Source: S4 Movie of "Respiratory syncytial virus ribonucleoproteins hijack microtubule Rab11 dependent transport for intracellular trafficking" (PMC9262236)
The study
The authors made a recombinant RSV that expresses a GFP-tagged nucleoprotein (GFP-N) alongside the normal N, so that viral ribonucleoproteins (RNPs, the viral genome packed in N with the polymerase) can be filmed and tracked inside cells.

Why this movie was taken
It is a drug test on one and the same cell. A549 cells (human lung epithelial line) were infected with RSV-GFP-N for 18 h. Green is GFP-N; the paper takes the small cytoplasmic dots as RNPs and the large bodies as inclusion bodies, where viral RNA is made. Left panel ("Before NZ"): no drug. Right panel ("After NZ"): after 20 µM nocodazole, which depolymerises microtubules; the text gives a 10 min treatment. The panels were recorded one after the other and are played side by side. Confocal, maximum projection of 3 planes, one frame every 0.63 s; the printed clock runs from 0 to 148.05 s. Scale bar 5 µm.

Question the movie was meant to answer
How do the GFP-N structures behave in the cell before and after nocodazole, and does anything differ between the two panels?

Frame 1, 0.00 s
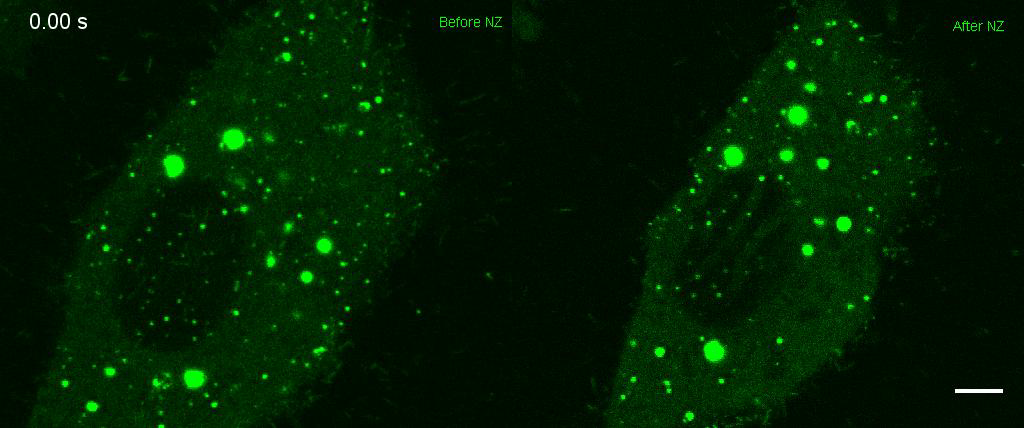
This A549 cell is about 18 h into RSV infection and has turned much of its cytoplasm over to making viral RNA. N coats the RNA genome, and with the polymerase L and its cofactor P it forms the RNP. Work on RSV shows that RNA synthesis is concentrated in inclusion bodies (PMC5601476), liquid-like condensates rich in N and P. New genomes must then reach the plasma membrane, where virions assemble. An RNP is too large to cross crowded cytoplasm quickly by diffusion, so motors on microtubules are a plausible carrier. Nocodazole tests this by removing the tracks.

Before the drug, GFP-N fills several large, rounded inclusion bodies around the nucleus, as expected if surface tension shapes them. Many small RNP-sized dots are scattered out to the cell edge, over a faint haze that is probably unassembled N. The nucleus excludes most of the haze; dots across it probably lie above or below it in the projection. Short filaments outside the cell may be virus or cell protrusions.

After the drug, inclusion bodies persist, so they do not need intact microtubules to hold together over this time. The cell is narrower and covers about a fifth less area, as if it had contracted, and small dots look sparser, though drift or focus could contribute. Transport cannot be judged from one frame.

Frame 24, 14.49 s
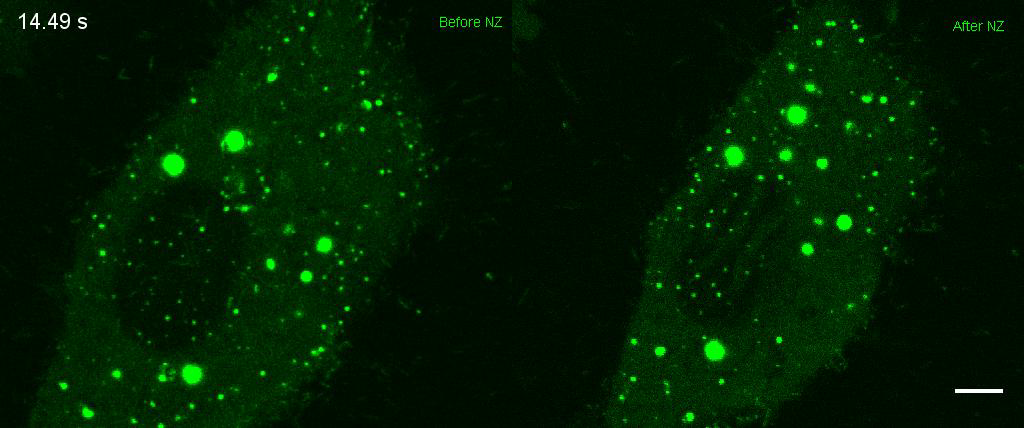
Before nocodazole, the cell still has working tracks, and RNP-like material leaves an inclusion body and travels away. A small satellite on a body beside the nucleus stays attached until about 9 s, slides round its side, separates by 11–12 s and runs on toward the nuclear edge, elongated as it goes. By 14 s it is nearly 4 µm from where it began. Export of new RNPs from a viral factory would look like this, although the satellite may only have been docked there.

A medium-sized granule near the narrow upper end of the cell barely moves for about 5 s, then runs roughly 2.5 µm toward the nucleus and stops, reaching about 0.7 µm/s. Such stop-and-go motion suggests a motor, possibly dynein, binding and releasing a microtubule. A brief streak over the nucleus near 2.5 s is probably another fast RNP. Many other dots only jitter.

Two large inclusion bodies lose their bulges and become rounder, which fits liquid relaxation.

After nocodazole, inclusion bodies and most dots stay nearly in place, and I see no comparable run. This favours microtubule-dependent transport, though 15 s is short.

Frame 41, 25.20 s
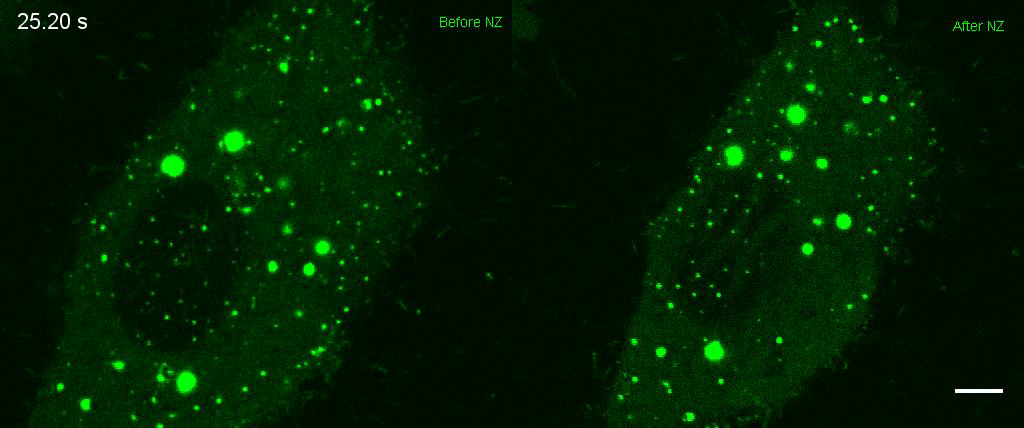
Before nocodazole, inclusion bodies are being moved as well as small structures. The large one below the nucleus shifts about 1 µm toward the granule cluster beside it and lengthens slightly on the way, as a soft condensate would if pulled or squeezed. The two bodies on the other side of the nucleus close their gap from roughly 3.8 to 2.7 µm without touching. The large bodies above the nucleus stay put, so this is not whole-cell drift. Motors or stirred cytoplasm could drive it.

The granule that ran at the narrow end now backs away from the nucleus about 1.4 µm in 4 s, then shifts sideways. Its reversal suggests opposing motors (dynein and a kinesin) or a switch of track. A streak leaves the granule cluster above the nucleus near 17 s and crosses over the nucleus, nearly 6 µm in just under 4 s; about 1.5 µm/s along a steady course strongly favours motor transport.

After nocodazole, the inclusion bodies barely move and most dots only jitter. That fits loss of tracks; the GFP-N haze does not fade, so bleaching is not the reason, but a general slowing is not excluded.

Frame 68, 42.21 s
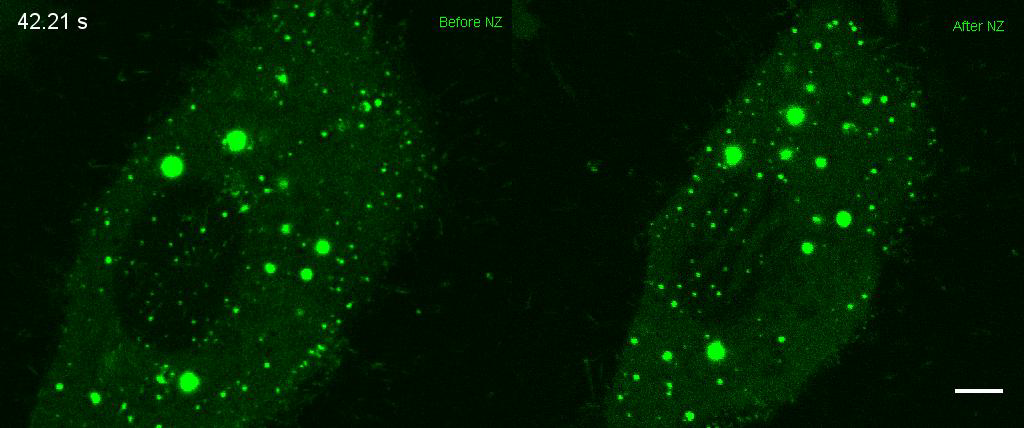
Before nocodazole, the cell sends a small dot on a long, smooth run: it travels about 7 µm in 8 s from the narrow upper end along the cell margin, at roughly 0.9 µm/s. Diffusion would not keep so steady a course, so a motor on a track is the best reading.

Close approach of inclusion bodies does not commit them to fusion. The two beside the nucleus that had drawn together separate again, from about 2.7 to 3.3 µm, while the one below the nucleus stops travelling and rounds up, as a liquid should once the pull or squeeze ends. The granule at the narrow end turns back toward the nucleus but creeps only about 1.2 µm in 17 s, slow enough for drag by moving cytoplasm as well as motors. Near the opposite end, a granule shifts over 1 µm toward a neighbour that blurs from about 35 s and is only a faint patch by 42 s, so the neighbour has probably left the imaged planes rather than fused.

After nocodazole, most inclusion bodies and dots hold position, but motion is not abolished: one granule, still until about 37 s, moves nearly 0.9 µm in 5 s toward a large inclusion body while its neighbours stay put. Surviving microtubules, actin or local flow could explain this.

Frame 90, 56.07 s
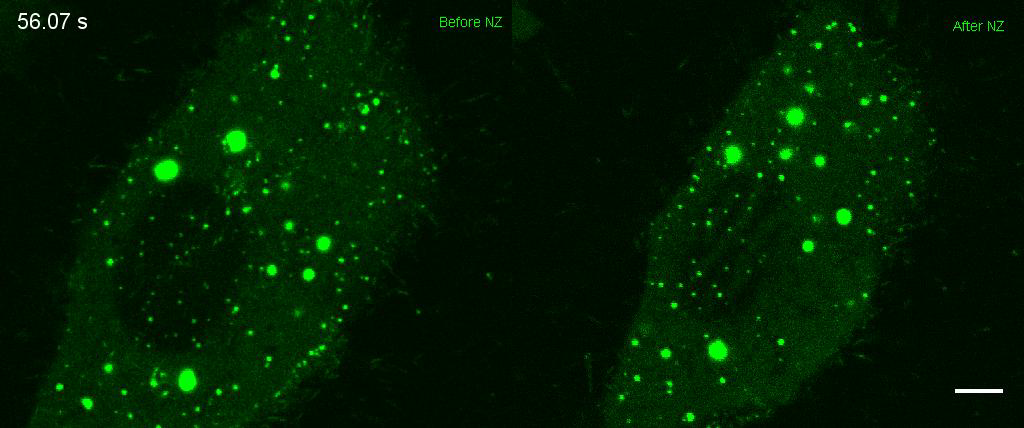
Before nocodazole, the cell runs an RNP-sized dot away from the neighbourhood of a large inclusion body. The dot comes into view near 47 s about 1 µm from the edge of the body below the nucleus and travels roughly 5 µm to the nuclear margin by 52 s, at just over 1 µm/s. It may be a new RNP being exported, but its exit from the body is not seen.

The outer of the two large bodies above the nucleus stays round until about 45 s. It then shifts some 0.7 µm away from its stationary neighbour and remains oval at 56 s. A local pull or squeeze acting faster than surface tension can round it up would explain this. The body below the nucleus shows a corner near 53.5 s and is elongated by 56 s, either from absorbing a small granule or from being deformed.

At the lower end, the granule that had blurred sharpens again within about 2.5 s, as expected if it moved in depth rather than fused.

After nocodazole, large bodies shift only about 0.2–0.3 µm and keep their shapes, and no comparable run appears. Microtubules therefore probably help move and deform inclusion bodies, directly or by stirring cytoplasm.

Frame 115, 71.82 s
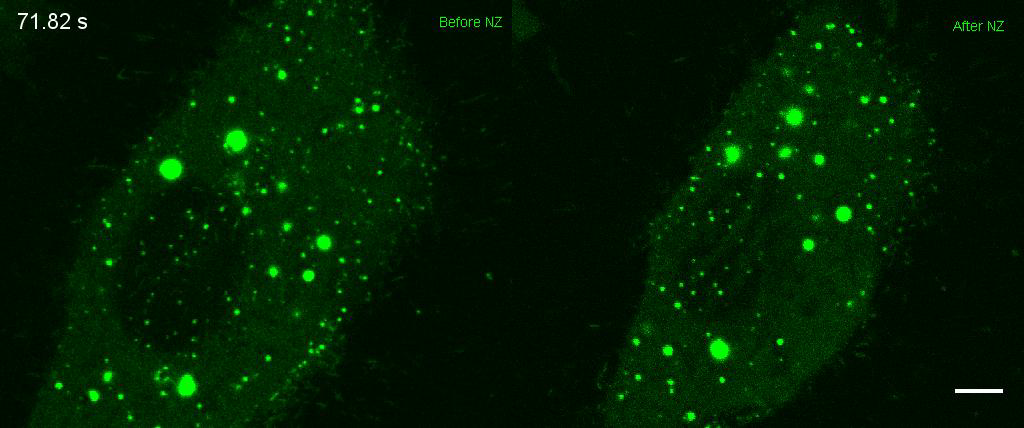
Before nocodazole, the cell moves a small dot outward: between about 60 and 65 s it travels nearly 4 µm through the cytoplasm below the nucleus toward the cell margin, then stops beside a granule near the edge. This is the direction new RNPs must take to reach budding sites, though budding is not seen.

Meanwhile one inclusion body relaxes while another stays deformed. The outer body above the nucleus returns about 0.5 µm toward its neighbour and becomes nearly round by 61–64 s. Recovery over several seconds fits a viscous, liquid-like body whose load has been released; the return probably reflects recoil of the surrounding cytoplasm or a new push. The body below the nucleus moves about 0.6 µm away from it yet keeps a narrow end toward the nucleus, probably held by a continuing pull or confinement, or by a small granule attached there without merging.

At the lower end, two granules close from about 4.3 to 2.4 µm while a nearby one stays put, so the movement is local.

After nocodazole, large bodies shift no more than about 0.3 µm and most granules jitter, strengthening the contrast, although the panels differ in time and light exposure.

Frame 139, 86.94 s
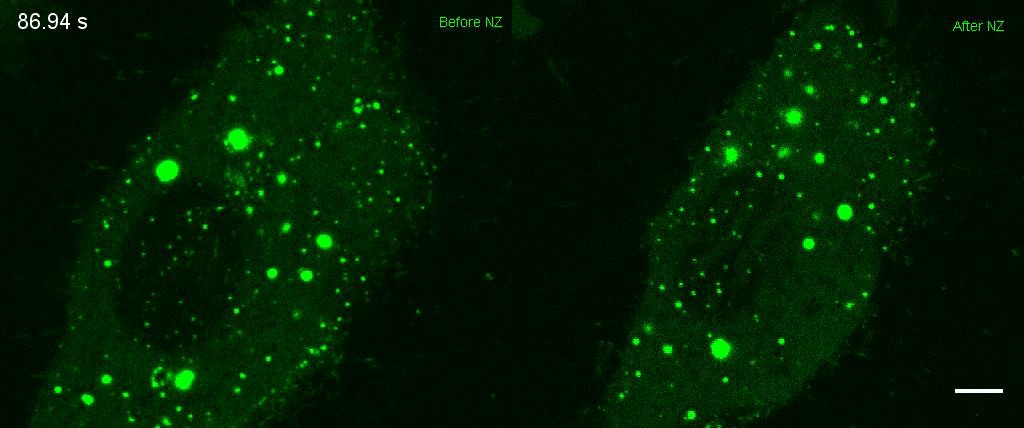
Before nocodazole, the cell keeps running small dots and reshaping its inclusion bodies. A dot beside the nucleus travels nearly 3 µm along the nuclear edge away from the lower end of the cell between about 72 and 75.5 s, then parks next to a larger granule, so a run can end at a stationary structure without merging.

The load on each large body seems to change within seconds. The body below the nucleus creeps back about 0.6 µm toward it. Its narrow end broadens by about 77–79 s, then a corner appears near 82 s on the side away from the neighbouring granules, leaving an oblique oval. A single permanently attached granule explains this less well than shifting pulls or squeezes, although granules could come and go. The outer body above the nucleus again creeps about 0.4 µm from its stationary neighbour and turns slightly oval.

The granules beside the lower body form a ring nearly 2 µm across, perhaps lining an unlabelled organelle. At the lower end, the two approaching granules part again, from about 2.4 to 2.8 µm, so proximity did not produce fusion.

After nocodazole, large bodies still shift no more than about 0.3 µm and show no comparable reshaping. This supports microtubules, directly or through cytoplasmic stirring, as a source of these forces.

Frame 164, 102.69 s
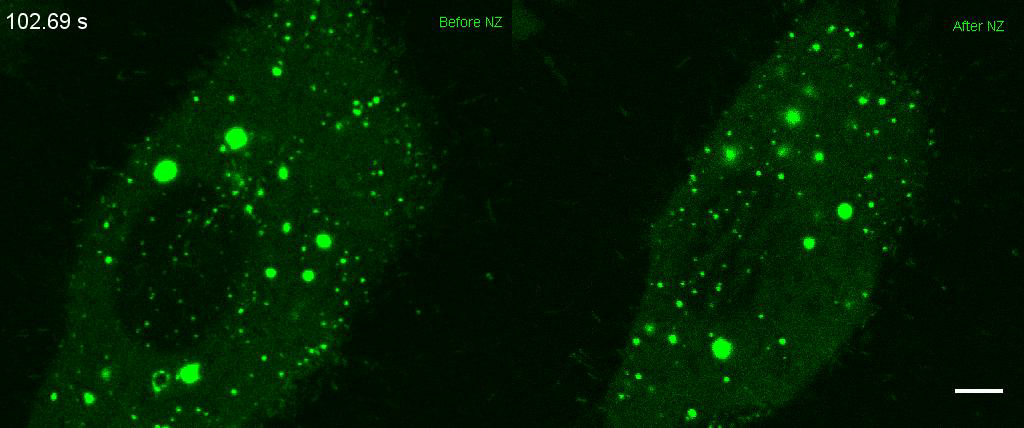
Before nocodazole, a granule near the lower end makes a fast run. It sits still, then from about 89.5 s travels roughly 4.5 µm toward the nucleus in 3 s, passing close beside a larger granule without joining it and drawn out to over 1 µm long at its fastest. About 1.4 µm/s strongly favours a motor on a track. The larger granule later dims and blurs, probably leaving the imaged planes.

The inclusion body below the nucleus is probably being pulled. It creeps about 0.8 µm away from the neighbouring granule ring, mostly by 98 s, and a corner forms on its leading side and is still there at 103 s. A squeeze alone explains a sharp leading corner less easily, although an attached granule could mimic it. The ring keeps its dark centre, supporting granules lining an unlabelled organelle.

After nocodazole, most structures hold position, but the granule near the lower large body that moved at 37–42 s shifts again, roughly 1 µm toward the nucleus within about 2.5 s, then stops. Some surviving tracks or actin may still support short bursts. At least four inclusion bodies above the nucleus dim and blur in place, a fade already under way, while those beside and below it stay bright, suggesting a local change of focus rather than dissolution or bleaching.

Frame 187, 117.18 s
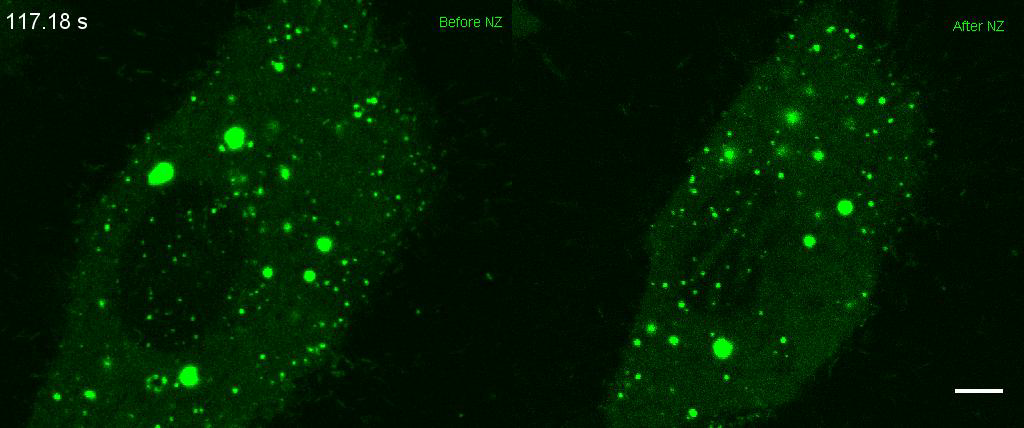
Before nocodazole, the cell carries one of its larger granules on a long run. The granule beside the nucleus barely moves until about 108 s, then travels roughly 5 µm along the nuclear edge toward the lower end of the cell in about 6 s. It reaches about 1.2 µm/s and appears elongated at its fastest, then slows and slips back about 0.5 µm. Sudden, directed motion past quieter neighbours strongly favours a motor on a track. A smaller dot took nearly the same line in the opposite direction at 72–75.5 s, as a microtubule used by opposing motors would allow.

The outer body above the nucleus moves about 0.5 µm away from its stationary neighbour and forms a tapered leading end by 110–112 s, which persists. A local pull fits best, though confinement could taper it too. The body below the nucleus loses its corner and rounds up by about 112 s, as its granule ring moves away and looks more broken. The blurred lower granule sharpens near 108 s and blurs again, supporting movement in depth.

After nocodazole, large bodies shift no more than about 0.4 µm, and no comparable run appears, consistent with lost microtubule tracks.

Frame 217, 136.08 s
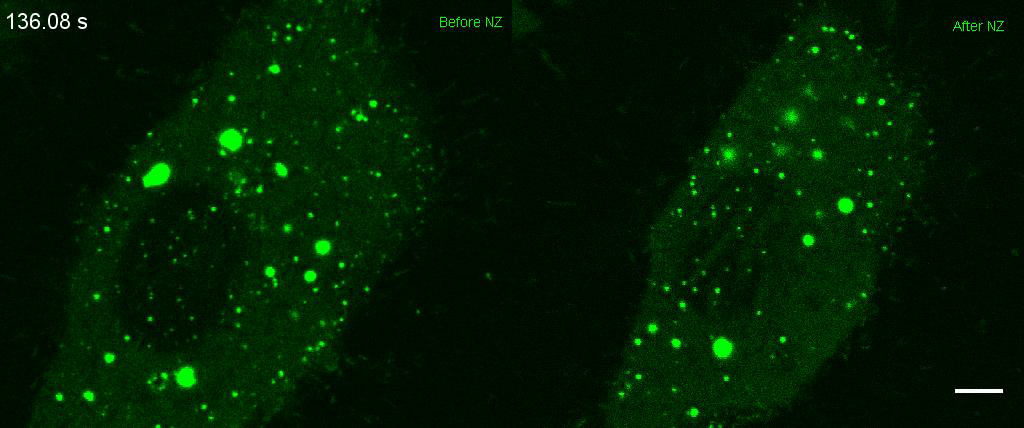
Before nocodazole, the cell carries a granule from near its lower edge to an inclusion body in one continuous run. The granule stays still until about 122 s, then travels nearly 8 µm toward the small inclusion body beside the nucleus, arriving just beneath it by about 130.5 s. It averages about 0.9 µm/s with a brief pause near 124–125 s, and looks elongated as it moves, as a motor-driven cargo would. It remains as a separate dot or dots against the body, so transport also runs inward to inclusion bodies and arrival did not bring immediate fusion.

Both large bodies above the nucleus now shift about 0.4–0.5 µm together, roughly keeping their gap, so the inner one is no longer a fixed reference. Those beside the nucleus move less, suggesting regional cytoplasmic flow or a shared pull. The outer body keeps its tapered leading end for the full 19 s and lengthens from about 3.2 to 3.4 µm, so its load or confinement persists. The blurred lower granule sharpens by about 127 s, again fitting movement in depth.

After nocodazole, large bodies shift only about 0.2 µm and I see no comparable run.

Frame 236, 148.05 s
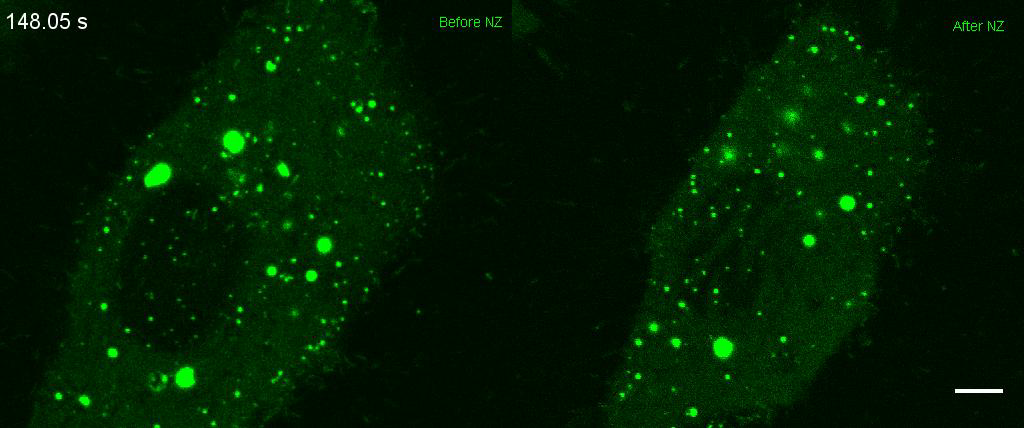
Before nocodazole, the cell keeps its RNP-sized dots and inclusion bodies moving to the end of the recording. A small dot runs about 3 µm toward the inclusion body below the nucleus between 141 and 146 s and is no longer visible once it reaches the edge; merging or a change of depth would both explain this. The dots under the small inclusion body beside the nucleus stay separate and spread along its side by 144–148 s, so arrival there did not lead to fusion. The outer body above the nucleus stretches to about 3.7 µm by 144 s, then shortens to about 3.35 µm by 148 s and looks blunter, as a liquid would if its load eased. Its inner neighbour moves about 0.4 µm away, so the pair no longer shifts as a unit. Granules near the lower end creep 0.6–0.7 µm.

After nocodazole, large bodies shift at most about 0.3 µm and those in focus stay round, while dots mainly jitter.

Overall, straight runs longer than 2 µm occur by the dozen before the drug and are not seen after it, while the bodies persist. That favours microtubule-dependent transport, perhaps with RNPs carried on Rab11a recycling vesicles, to which RSV polymerase binds in other work (PMC13456277) but which are unlabelled here. The later recording, without a vehicle control here, limits certainty.

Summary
The infected cell makes viral RNA in liquid-like inclusion bodies and must move new RNPs outward to budding sites. Before nocodazole, most GFP-N dots jitter, but many make directed runs at about 0.7–1.5 µm/s. A satellite leaves an inclusion body beside the nucleus and travels nearly 4 µm by 14 s; a dot covers 7 µm along the cell margin at 26–34 s; another moves nearly 4 µm toward the cell margin at 60–65 s; a granule runs 5 µm along the nucleus at 108–114 s; and one travels nearly 8 µm to an inclusion body at 122–130.5 s. Runs go both ways, once along nearly the same line beside the nucleus, which fits opposing motors. Large inclusion bodies also shift back and forth and deform. The outer body above the nucleus stretches by 56 s, rounds up by 61–64 s, then tapers from about 110 s and is still elongated at 148 s.

After nocodazole, dots mostly jitter. One granule makes two short moves of about 1 µm, near 37–42 s and 86–89 s. The bodies persist; those in focus stay round, while several above the nucleus fade in place, probably through focus. Their slow creep adds up to about 0.5–2.2 µm by 148 s, so they are not immobile.

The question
Yes, the panels differ. Before nocodazole, dozens of straight runs longer than 2 µm occur, and inclusion bodies are repeatedly displaced and deformed. After it, no such run is seen. The share of 3 s dot displacements over 1 µm falls about tenfold, from roughly 4% to 0.4%, although many dots remain visible. Net inclusion-body displacement is not clearly smaller; what is lost is the fast, reversing motion and strong reshaping.

The movie answers clearly that behaviour changes in this cell, but only partly that microtubule loss is the cause: it shows one cell, no vehicle control, no microtubule label, and a later recording with some focus loss. Companion recordings help. A DMSO-treated cell keeps making long runs, a cell in a lower nocodazole dose almost none, and a cell refilmed after cytochalasin D still runs, though less, so refilming alone does not stop transport. In other work, nocodazole also largely stops long-distance Rab11A motion in A549 cells (PMC6946661).

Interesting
1. The outer inclusion body stays elongated for over 30 s, stretching from about 2.6 to 3.7 µm, although it earlier rounded up within seconds. A sustained pull or confinement, or local stiffening, could explain this. The shape is certain, its cause is not. Test: label microtubules, add nocodazole during deformation and watch for recoil; compare FRAP in round and tapered bodies.

2. Granules form a ring nearly 2 µm across beside the lower body, recognisable though broken at 117 and 148 s. They may line an organelle carrying RNPs. I am moderately sure of the ring, but its identity is a guess. Test: image Rab11, endosome, lysosome and lipid-droplet markers, then use correlative electron microscopy.

3. After nocodazole, the cell covers about a fifth less area, and two bodies beside the nucleus slowly separate, from about 4.6 to 5.6 µm. Actomyosin contraction, which microtubule loss raises in other cells (PMC2705188), could deform the cytoplasm. The separation is fairly clear, its cause is weakly supported, and focus may affect the area. Test: add ROCK or myosin inhibitors, with vehicle controls and full-depth imaging.

